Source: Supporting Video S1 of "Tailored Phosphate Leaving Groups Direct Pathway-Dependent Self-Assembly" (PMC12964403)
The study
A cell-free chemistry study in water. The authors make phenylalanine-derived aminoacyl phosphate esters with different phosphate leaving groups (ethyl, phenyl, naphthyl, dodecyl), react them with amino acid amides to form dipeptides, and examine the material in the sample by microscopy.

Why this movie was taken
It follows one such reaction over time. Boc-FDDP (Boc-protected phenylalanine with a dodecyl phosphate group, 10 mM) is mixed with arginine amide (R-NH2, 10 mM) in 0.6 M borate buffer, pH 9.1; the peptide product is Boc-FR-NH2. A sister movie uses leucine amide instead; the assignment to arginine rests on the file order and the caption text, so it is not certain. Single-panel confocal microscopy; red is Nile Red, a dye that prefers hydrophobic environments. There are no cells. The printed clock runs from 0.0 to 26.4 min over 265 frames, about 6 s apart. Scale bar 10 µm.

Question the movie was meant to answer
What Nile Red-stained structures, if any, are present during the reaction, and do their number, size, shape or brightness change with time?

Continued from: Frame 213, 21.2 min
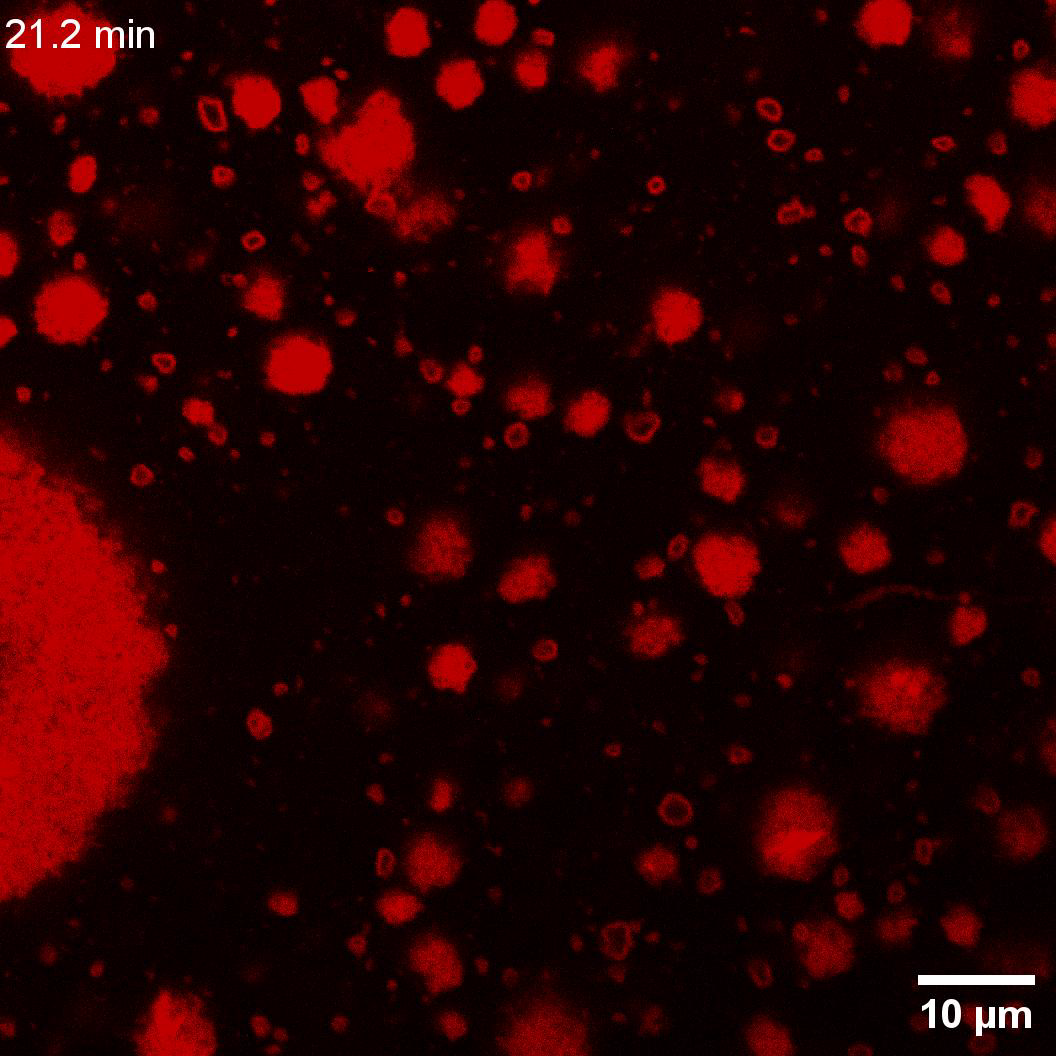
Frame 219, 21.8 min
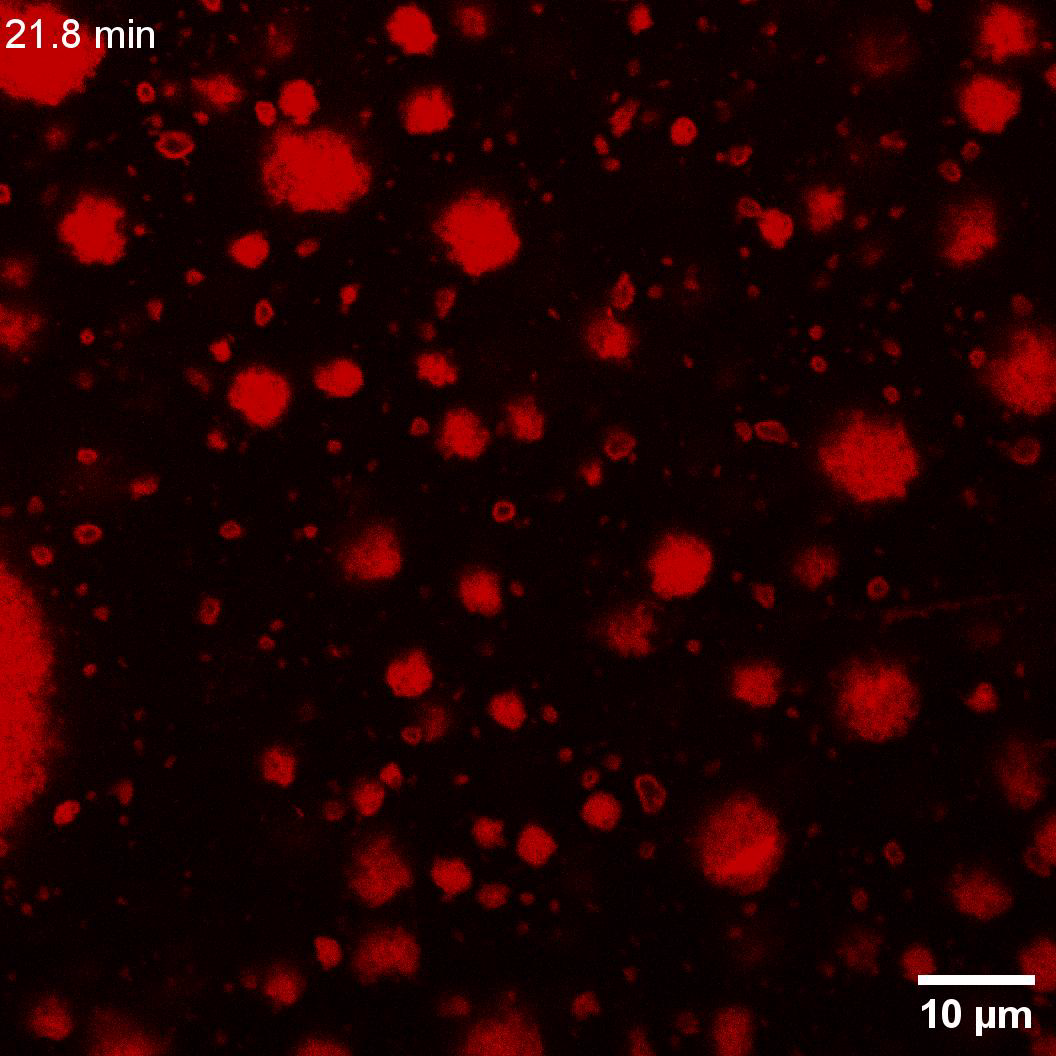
Two large globules probably coalesce at the start of this interval, and a vesicle is lost at their contact. The approaching pair, about 7.5 and 6 µm wide, meets at 21.2–21.3 min: the smaller turns hazy, then forms a lobe on the larger. By 21.5 min one nearly round body about 9 µm wide remains. Neither partner nor the ring pinched between them is seen separately again. The product is about the size expected from their combined volume, so joining is likelier than tumbling, although one partner slipping out of focus is not excluded. The ring may have been absorbed, burst or displaced. The product looks lumpy again by 21.8 min, as packed, only slowly relaxing material would.

A neighbouring ragged globule sharpens and widens to about 7 µm in place, probably through focus. The thread goes from arched to nearly straight, then wavy and straighter again, reinforcing a flexible tubule or fibre. A ring about 3 µm long, probably the same one throughout, opens and then flattens, consistent with a floppy membrane. The globule with the bright wedge keeps it while drifting, favouring a lasting inner domain. The giant mass mostly leaves view, so its shrinking is not dissolution.

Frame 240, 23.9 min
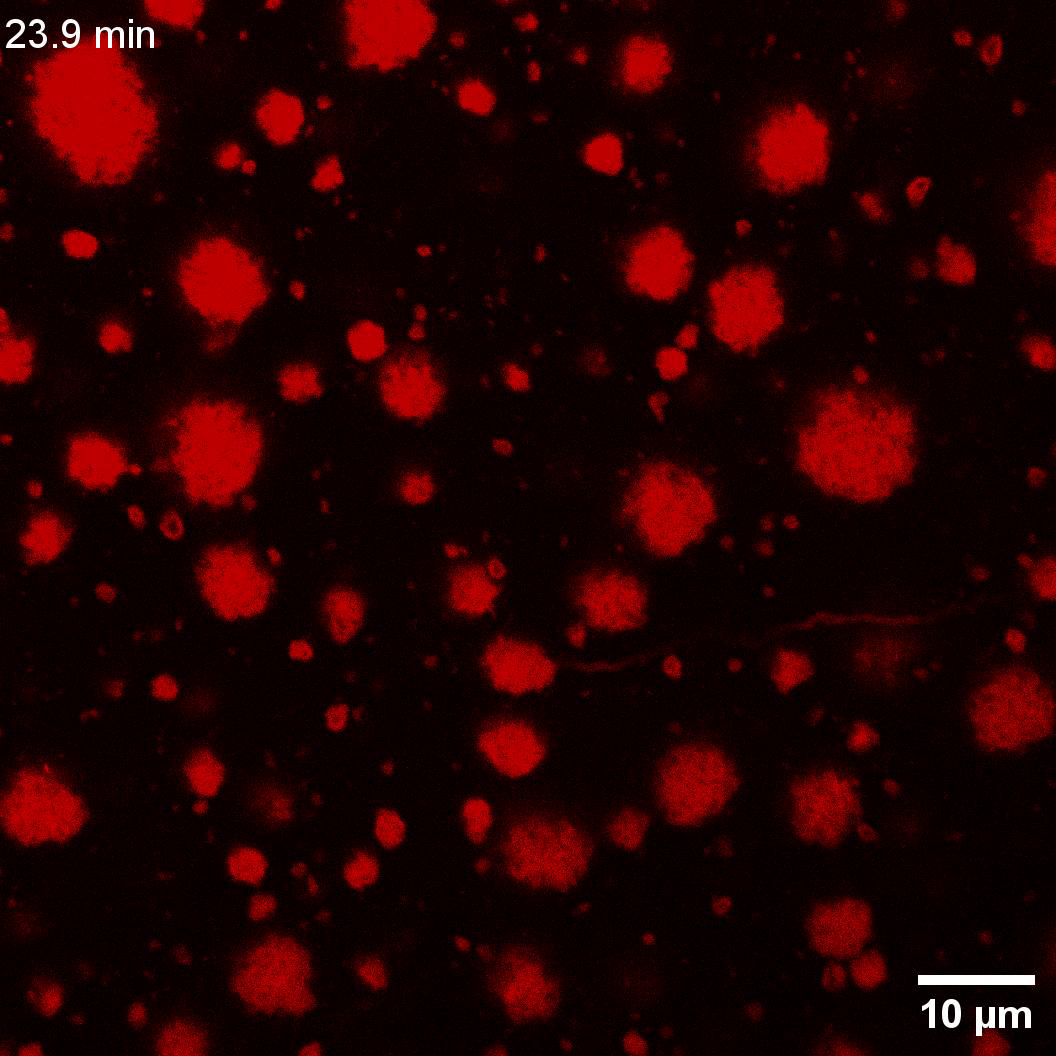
The filled globules are coalescing with each other, and some of the pairs relax quickly. The clearest case lies near the field's upper edge: two globules about 5 µm wide meet as a dumbbell at 22.0 min, become one blunt body within 6 s and are nearly round by 22.2 min, at about the 6 µm expected from their combined volume. Such material must be able to flow, so my viscous or gel-like reading does not hold for every globule. The body barely drifts and keeps enlarging, so contacts or amphiphile transfer may still feed it, though the field edge cuts part of it off.

The hydrophobic phase is now dominated by large filled globules, commonly 6–8 µm and up to about 10 µm wide. Bodies reaching the focal plane also contribute: one globule about 8 µm wide develops in place within 0.7 min, from dim haze to solid-looking body. By contrast, a globule of about 8 µm that can be followed throughout drifts about 17 µm without clear growth. Two others touch near 22.5 min and then separate, so contact does not always fuse them.

Rings are sparser by the end but still present. The bright wedge shrinks and fades within its globule, so that compact core may be loosening, though rotation could hide it. The thread shows about 35 µm of wavy length, supporting one long flexible fibre or tubule seen piecemeal before.

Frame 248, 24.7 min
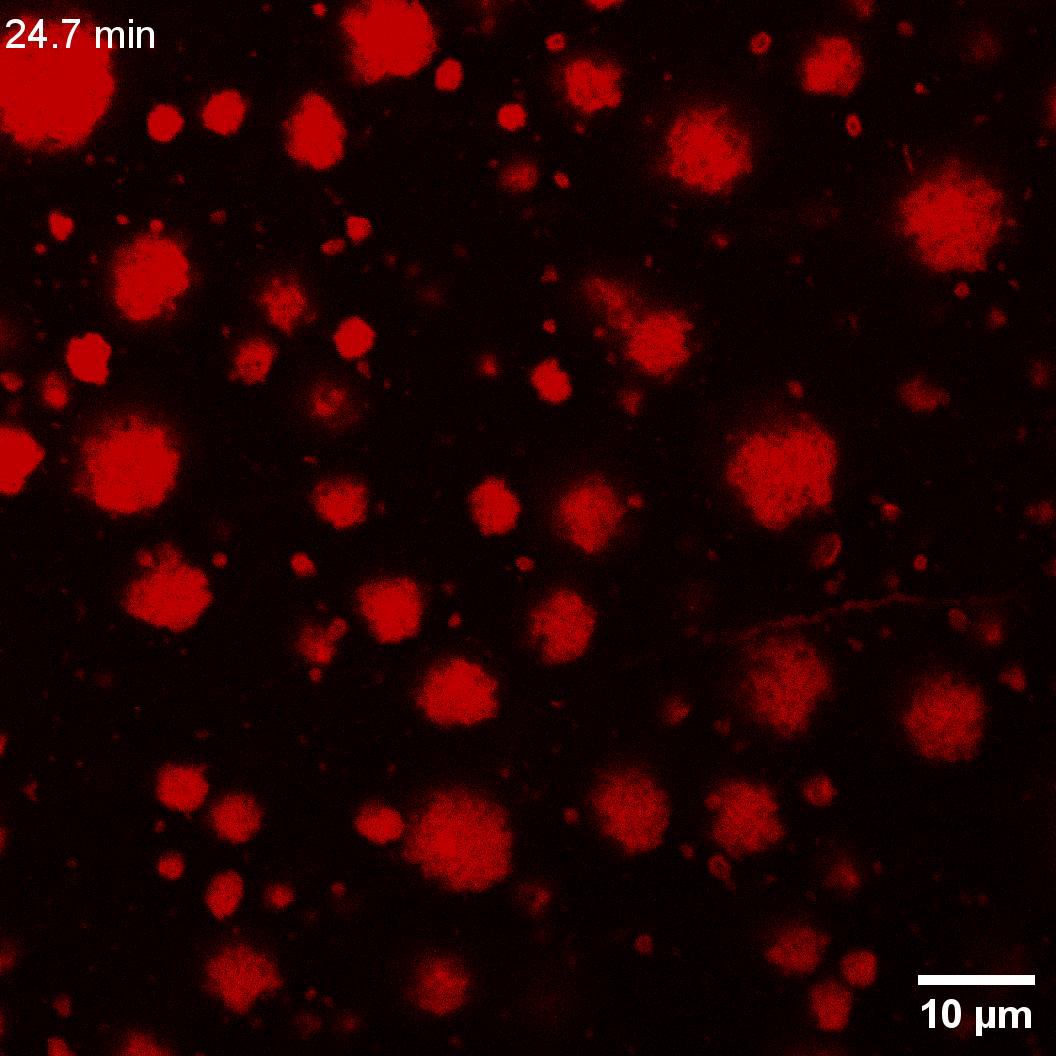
The filled globules mostly persist at stable size while drifting and turning through the focal plane, with one possible merger beginning at the end. Two large globules followed throughout move about 6–7 µm and stay roughly 7 and 10 µm wide. Another lower in the field seems to shrink from about 8 to 6 µm, then reaches about 9.5 µm, too quick a reversal for amphiphile loss and uptake. A haze beside the thread likewise becomes a globule about 7 µm wide.

Two neighbouring globules, each about 5.5–6.5 µm wide, stay separate with centres about 8 µm apart until 24.6 min. At 24.7 min one has become a ragged patch that reaches across the gap toward its compact partner. It may be leaving focus, but material drawn across the gap would look the same, so fusion cannot be ruled out. Lumpy, frayed margins still favour packed, only partly fluid material.

What is probably a single ring turns angular, then oval, within half a minute, as a floppy membrane would. The thread remains near its place as globules pass, so it is probably anchored at least partly.

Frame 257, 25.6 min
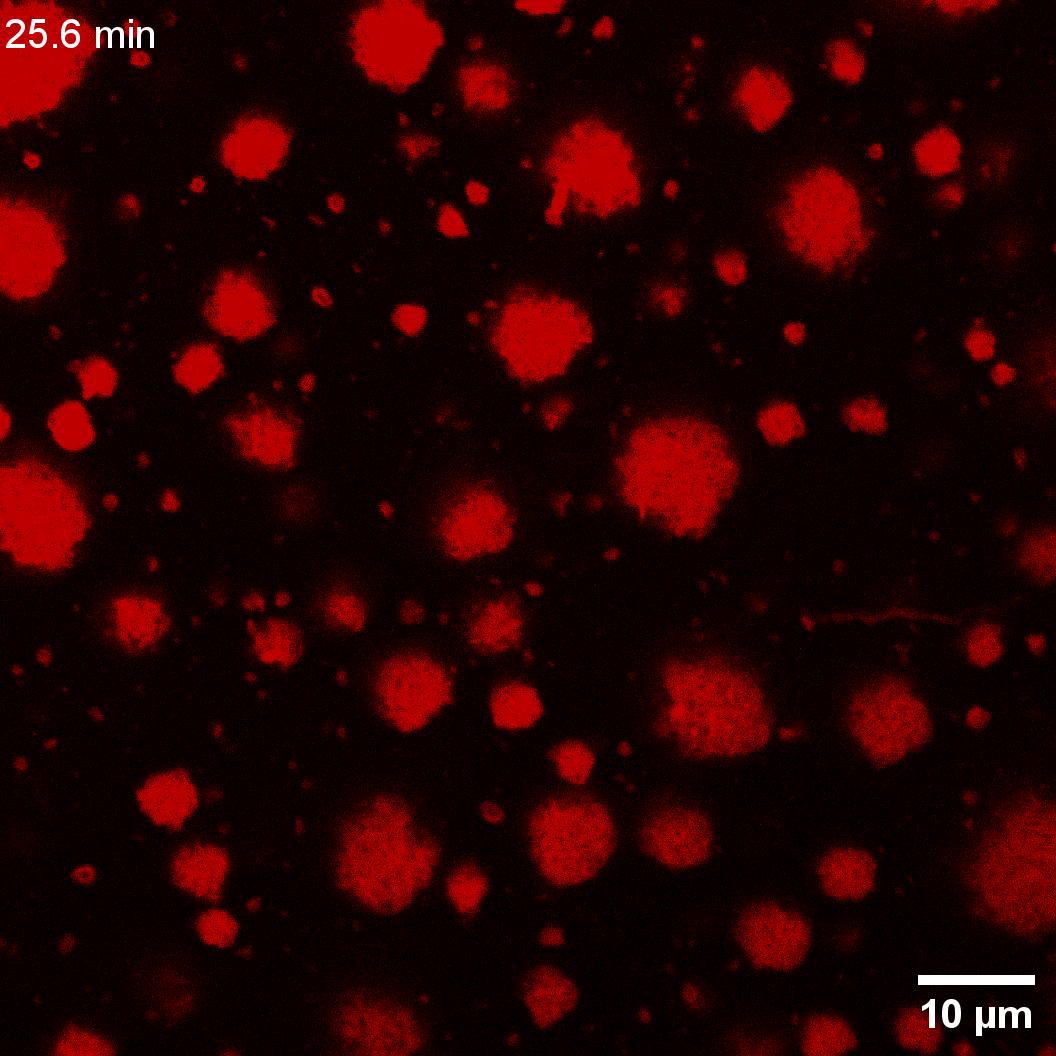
Two neighbouring globules have probably coalesced, the third likely fusion of this late phase. The pair that stood apart at about 6 µm each becomes one oval, about 9 by 6.5 µm, at 24.8 min, and a nearly round body about 7.5 µm wide by 24.9 min. It stays single afterwards and has about their combined volume. My overlap reading is therefore less likely, although a partner sinking from focus is not fully excluded. The joined body rounds within seconds yet keeps a frayed edge, so the material seems to flow while remaining granular.

Other large globules stay roughly constant over 0.9 min, so slow amphiphile uptake is not evident on this scale. One near the upper edge barely moves while its neighbours drift 5–11 µm, so it is probably stuck to the glass, and it stays about 8 µm wide. The new large body at the field's edge drifted in.

A globule carries a rod or tubule about 3–4 µm long from 25.0 min onward, moving with it. It could be an attached anisotropic assembly turned into view or an outgrowth; either suggests ordered packing, perhaps bilayer tubes. A ring touched a 10 µm globule, separated, then vanished, probably from focus. The thread shortens to about 15 µm in place, probably as parts leave focus.

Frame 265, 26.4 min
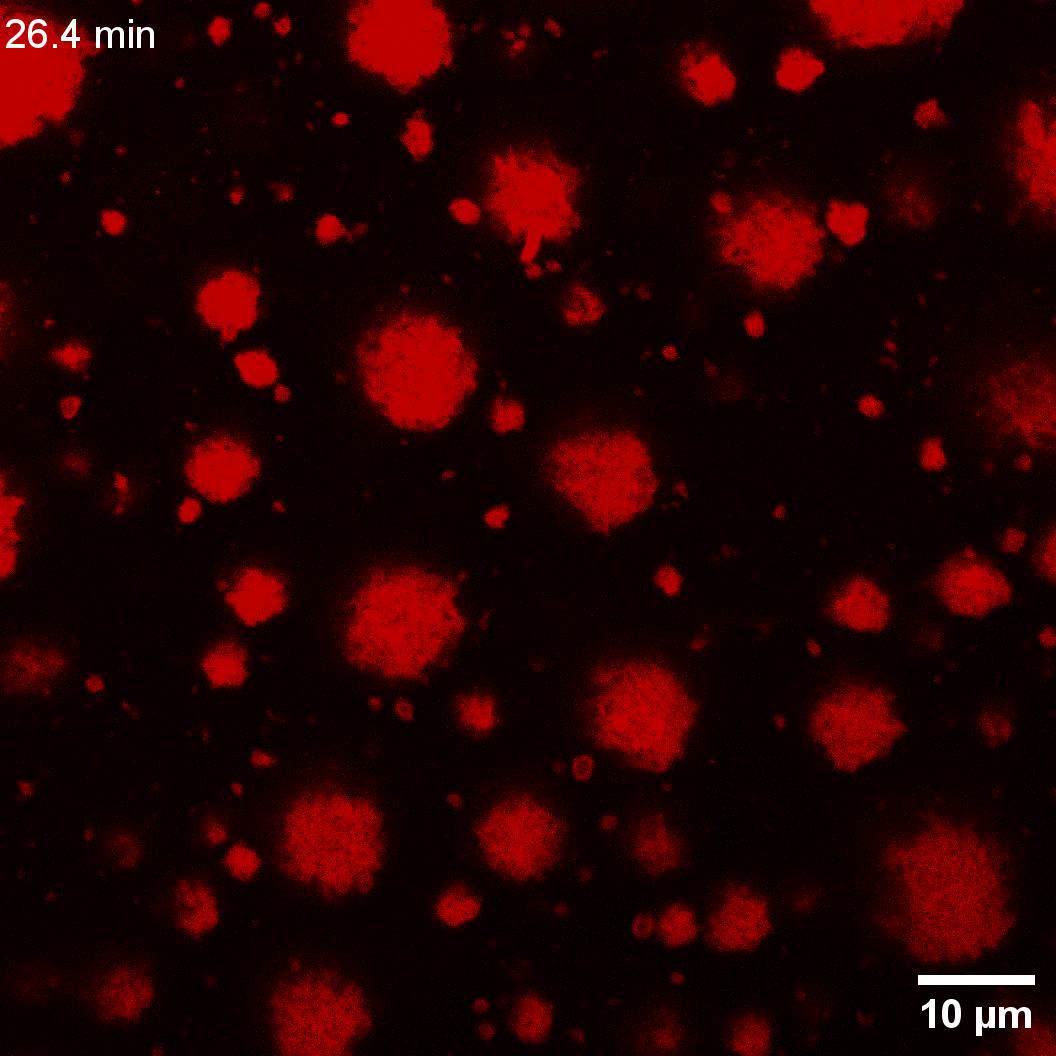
The globules keep coalescing as the record ends. Two neighbours about 6 and 5 µm wide lose their separate outlines between 25.6 and 25.9 min: a stretched, ragged body spans their positions at 25.8 min, and one globule, about 8 µm by 26.1 min, remains. A further ragged lobe joins its lower side at 26.2–26.3 min, leaving a body about 9 µm wide. Elsewhere a compact globule about 2.5 µm wide nears a larger one by 26.0 min, forms a bump on it at 26.3 min, and by 26.4 min only a rounder, 10 µm body remains, so it was probably absorbed. Its volume is far too small to explain the larger one's recovery from a ragged patch, so focus contributes, and it could also hide lost partners.

The rod stays on its globule, pointing the same way, so firm attachment is likelier. The thread shows about 40 µm of length at 25.8 min, then fades almost completely within 0.6 min, so its visible length follows focus.

The record ends with globules commonly 5–10 µm wide, a few rings of 1.5–2 µm and sparse specks. Overall, specks gave way to vesicle-like rings, then globules that grew at least partly by fusion, consistent with dodecyl phosphate and cationic peptide or amide co-assembling; settling contributes, and chemical conversion was never measured here.

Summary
Boc-FDDP is both an activated amino acid and an amphiphile. Attack by arginine amide should form Boc-FR-NH2 and release dodecyl phosphate. Pairing between anionic amphiphiles and the cationic amide or peptide could then reshape the assemblies, though this is inferred.

At 0.0 min, Nile Red marks dense, mostly submicrometre bodies. Possible rings around dim interiors appear near 5.0 min, are clear by 6.6 min, and reach mostly 1–2.5 µm by 13–15 min. Their angular, folded outlines suggest flexible vesicle membranes. Filled globules become increasingly prominent: 3–4 µm at 15.2 min, and commonly 5–10 µm at 26.4 min, when rings are few. Giant bodies drifted in from 10.4 min; two met by 18.8 min and looked like one mass by 19.6 min, probably through slow coalescence.

Globules grow at least partly by fusion. One pair goes from dumbbell to nearly round at 22.0–22.2 min, and others probably join at 21.2–21.5, 24.7–24.9 and 25.7–26.4 min. One globule followed from 19.1 to 26.4 min enlarges from about 5 to 8 µm, while others hold steady for minutes. No ring was seen converting into a globule. Settling, drift and focus also contribute.

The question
The movie largely answers it. Nile Red-stained structures are present throughout, and the population changes: many fine specks (0.0 min), numerous rings among globules (13–15 min), then fewer rings and larger globules (21.2 and 26.4 min). Detected bodies fall more than tenfold, from about 1,800 to about 140, while the stained area outside the giant bodies stays near 15–20%. Material gathering into fewer, larger bodies would do this. Part of the loss of specks may be weak detection, since the 17.3 min frame revealed faint ones. That single-frame brightening was probably instrumental. The signal between resolved bodies falls steadily by well over half, as expected if fine material or dye leaves the water, though bleaching could add; the brightest globules reach the detector's limit, so their brightness cannot be followed. One drifting plane cannot fully separate growth from arrival, and nothing here measures peptide formation or shows that the reaction causes the changes. In related work, mixing an aminoacyl phosphate ester with arginine in the same buffer also turned small aggregates into larger assemblies, and the peptide product was held responsible (PMC11790832).

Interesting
1. Rings precede the dominance of filled globules. Changing composition, perhaps charge neutralisation as product and dodecyl phosphate accumulate, could destabilise vesicles. The sequence is fairly secure; conversion is a guess, although one ring disappears as two globules close on it (21.2–21.3 min). Test with z-stacks, parallel HPLC, a no-amide control, and premixed Boc-FR-NH2 plus dodecyl phosphate.

2. Globules have frayed, granular margins and some touch without fusing (17.4, 22.5 min), yet others merge and round within about 6–20 s, while the joined giant mass stays unrounded as far as it can be seen. This suggests a soft, granular phase of variable fluidity, perhaps a sponge phase, packed vesicles or a hydrated coacervate. I am moderately confident that the smaller globules can flow. Test with FRAP, X-ray scattering, cryo-EM and polarised light.

3. A flexible thread shows up to about 40 µm of wavy length (25.8 min), and a rod stays attached to a globule from 25.0 to 26.4 min. Both could be tubular membranes or peptide fibres; the study's other movie, probably with leucine amide, is full of fibres and spiky clusters. Their existence is likely, their nature unknown. Test with cryo-EM, a water-soluble dye for a lumen, and an amyloid-type fibre dye.

